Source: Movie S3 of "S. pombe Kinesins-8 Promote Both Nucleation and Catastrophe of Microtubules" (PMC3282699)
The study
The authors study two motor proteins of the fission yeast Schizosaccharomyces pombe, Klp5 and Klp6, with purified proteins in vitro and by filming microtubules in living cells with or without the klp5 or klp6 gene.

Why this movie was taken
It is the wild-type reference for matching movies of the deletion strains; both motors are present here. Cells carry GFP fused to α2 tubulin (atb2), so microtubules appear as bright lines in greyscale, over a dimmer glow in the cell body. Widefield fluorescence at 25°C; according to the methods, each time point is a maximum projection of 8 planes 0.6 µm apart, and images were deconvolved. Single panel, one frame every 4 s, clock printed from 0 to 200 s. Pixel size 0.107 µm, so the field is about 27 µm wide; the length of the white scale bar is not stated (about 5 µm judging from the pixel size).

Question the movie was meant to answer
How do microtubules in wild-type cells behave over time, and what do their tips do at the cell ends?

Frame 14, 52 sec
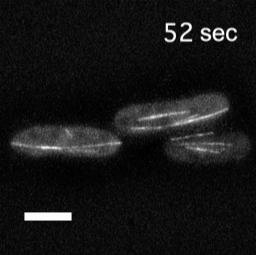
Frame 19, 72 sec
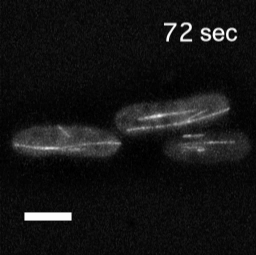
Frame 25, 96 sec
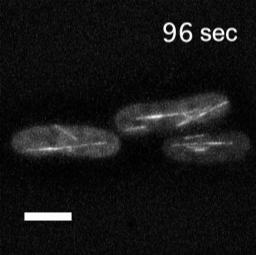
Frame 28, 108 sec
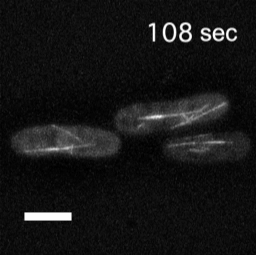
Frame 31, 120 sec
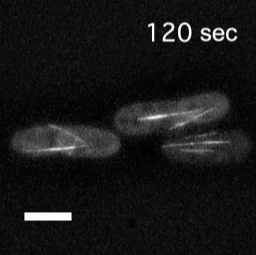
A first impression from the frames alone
A bundle end stays nearly motionless in the cytoplasm for over 2 minutes, well short of the cell end. Seen: this end advances slowly, by less than about 1 µm, over the first 40 s. It then holds roughly the same place, about 2 µm or more short of the cell end, until about 188 s. During that time the opposite end extends, pauses and collapses. Only at 192-200 s does the fixed end shift slightly. Known: wild-type plus ends usually grow or shrink in the cytoplasm and dwell mainly at the cell ends; the published dwell quoted in the notes is about 0.9 min. Inference: it may be a long-paused plus end, a stabilised or anchored minus end (so the bundle is not symmetric), or an end blocked by an obstacle such as the nucleus or a vacuole. The notes record the fixed tips only for part of this time and do not explain them.

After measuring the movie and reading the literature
A microtubule bundle end stalls in open cytoplasm
In one normal fission yeast cell, one end of a microtubule bundle stayed within about a third of a micrometre for about two and a half minutes, some 2.6 micrometres short of the cell end, while the bundle's other end grew and collapsed; why it stayed still is untested.

Fission yeast cells in interphase carry a few microtubule bundles. Each has a fairly stable, bright middle where microtubules overlap, and outer ends that grow to the cell end, dwell and shrink back (PMC2996303). One bundle end in wild-type Movie S3 does not do this. It is one of four wild-type ends that I tracked.

What could not be tested comes first: the movie has no marker for polarity, motors or organelles, and there is no second wild-type movie. The cause is therefore open.

The stop itself is real. From 40 to 188 s the tip stays within a 0.30 µm range, about 2.6 µm short of the cell end. My first tracker showed excursions of up to 0.5 µm at 76-120 s; a steadier brightness reference removes most of them, although the 70% threshold still gives a 0.53 µm range. The same bundle's opposite end collapses by over 3 µm meanwhile. Stage drift is below 0.1 µm and the arm near the tip does not fade.

The brightness suggests what the end is. The middle is 0.87-1.14 times the sum of the two arms, as for a short, 3 µm microtubule overlapping a longer one. When the longer one collapses it halts near the far edge of the overlap, as known for CLASP-dependent rescue. The still tip is then one end of a short stable microtubule (inferred, about 80%).

Which end is undecided. Usual geometry makes it a paused plus end (about 42%). Against that, its advance at 16-40 s was matched by a 0.54-0.86 µm leftward shift of the pattern inside the bundle, so it probably slid and did not grow. A capped minus end is almost as likely (about 38%). Against that, the tip lies about 1 µm outside the overlap, and its final 0.45 µm retreat had no matching interior shift. A dark round body lies ahead on the axis, but its centre is 1.6 µm away with ordinary cytoplasm between, so contact is not shown.

No clean repeat was found in the three deletion movies, where only one end was tracked, and it crept about 1 µm in 80 s (others viewed). In S3 an overlap edge in the left cell held for about 70 s, a different and ordinary situation.

The paper plots only microtubules touching the cell wall (median 36 s; Fig 7), and its model (Fig 8) draws no such end. Later papers also count dwell at cell ends only. Stable overlaps, capped minus ends and sliding are established, so this is one unresolved example of a known kind.

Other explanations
1. Capped, static minus end facing outward (about 38%, included above). For: minus ends are normally capped; the early advance looks like sliding. Against: minus ends usually lie inside the overlap, whereas this tip is about 1 µm outside; it shortened at 188-196 s without a matching interior shift.
2. Blocked by an obstacle (about 10%). Nucleus unlikely: the tip faces away from mid-cell (inference). A dark round spot lies near the axis at about (123,121) px, about 36-39 against 50 grey levels, but its centre is about 1.6 µm from the tip, ordinary cytoplasm lies between, and the filament does not bend. Attachment to a mitochondrion, which stabilises microtubules (PMC10112971), is untested.
3. Small growth and shrinkage cancelling (about 7%): limited to a 0.30 µm range at half height, 0.53 µm at the 70% level.
4. Drift or focus (about 3%): not supported.
A fully static bundle is excluded: between 132-144 and 176-188 s the interior pattern shifted right by 0.64-0.70 µm (0.16 µm if the tip is included) while the tip stayed. This may be sliding or new growth inside the overlap.

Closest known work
Nearest: PMC2996303 (opened). Same: relatively stable medial overlap with capped minus ends, CLASP rescue of shrinking ends there, kinesin-14 sliding. Different: plus ends outside the overlap are described as dynamic. What is left as new is only the example: one end holding for about 150 s about 1 µm outside the overlap.
- PMC3627915 (opened): capped minus ends, mostly flared wild-type plus ends. Static tomography.
- PMC4154295 (opened): wild-type dwell at cell tips 0.9±0.4 min, growth 3.5 and shrinkage 12.2 µm/min. Dwell counted only at the cortex.
- PMC6216294 (opened): dwell counted only in the last 1.1 µm; early cytoplasmic catastrophe without Tea2. No long cytoplasmic pause in the passages read.
- PMC10112971 (opened): mitochondrial attachment stabilises microtubules. No fixed end in the passages read.
- PMC5383399 (abstract only): KIF21B induces pausing, mammalian.
- PMC3053978 and PMC5942541: not in the open collection. Older fission yeast papers on pauses could not be read, so absence from print is not claimed.

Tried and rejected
- Free-width edge fit: unstable while the middle is bright; replaced in checks.
- Half-height tracker with a 5-10 px arm reference: gave excursions of up to 0.5 µm at 76-120 s that mostly vanish with a steadier reference.
- Growth before the pause as evidence for a plus end: withdrawn, because the interior pattern moved with the tip.
- Whole-bundle translation as cause of the final retreat: not supported (a known shift of 0.43 µm was recovered).
- Automatic track of the other end: jumps where filaments cross; only its collapse is used.
- Control kymographs on wrong rows, redone.
- Nucleus as obstacle (geometry); vacuole contact.

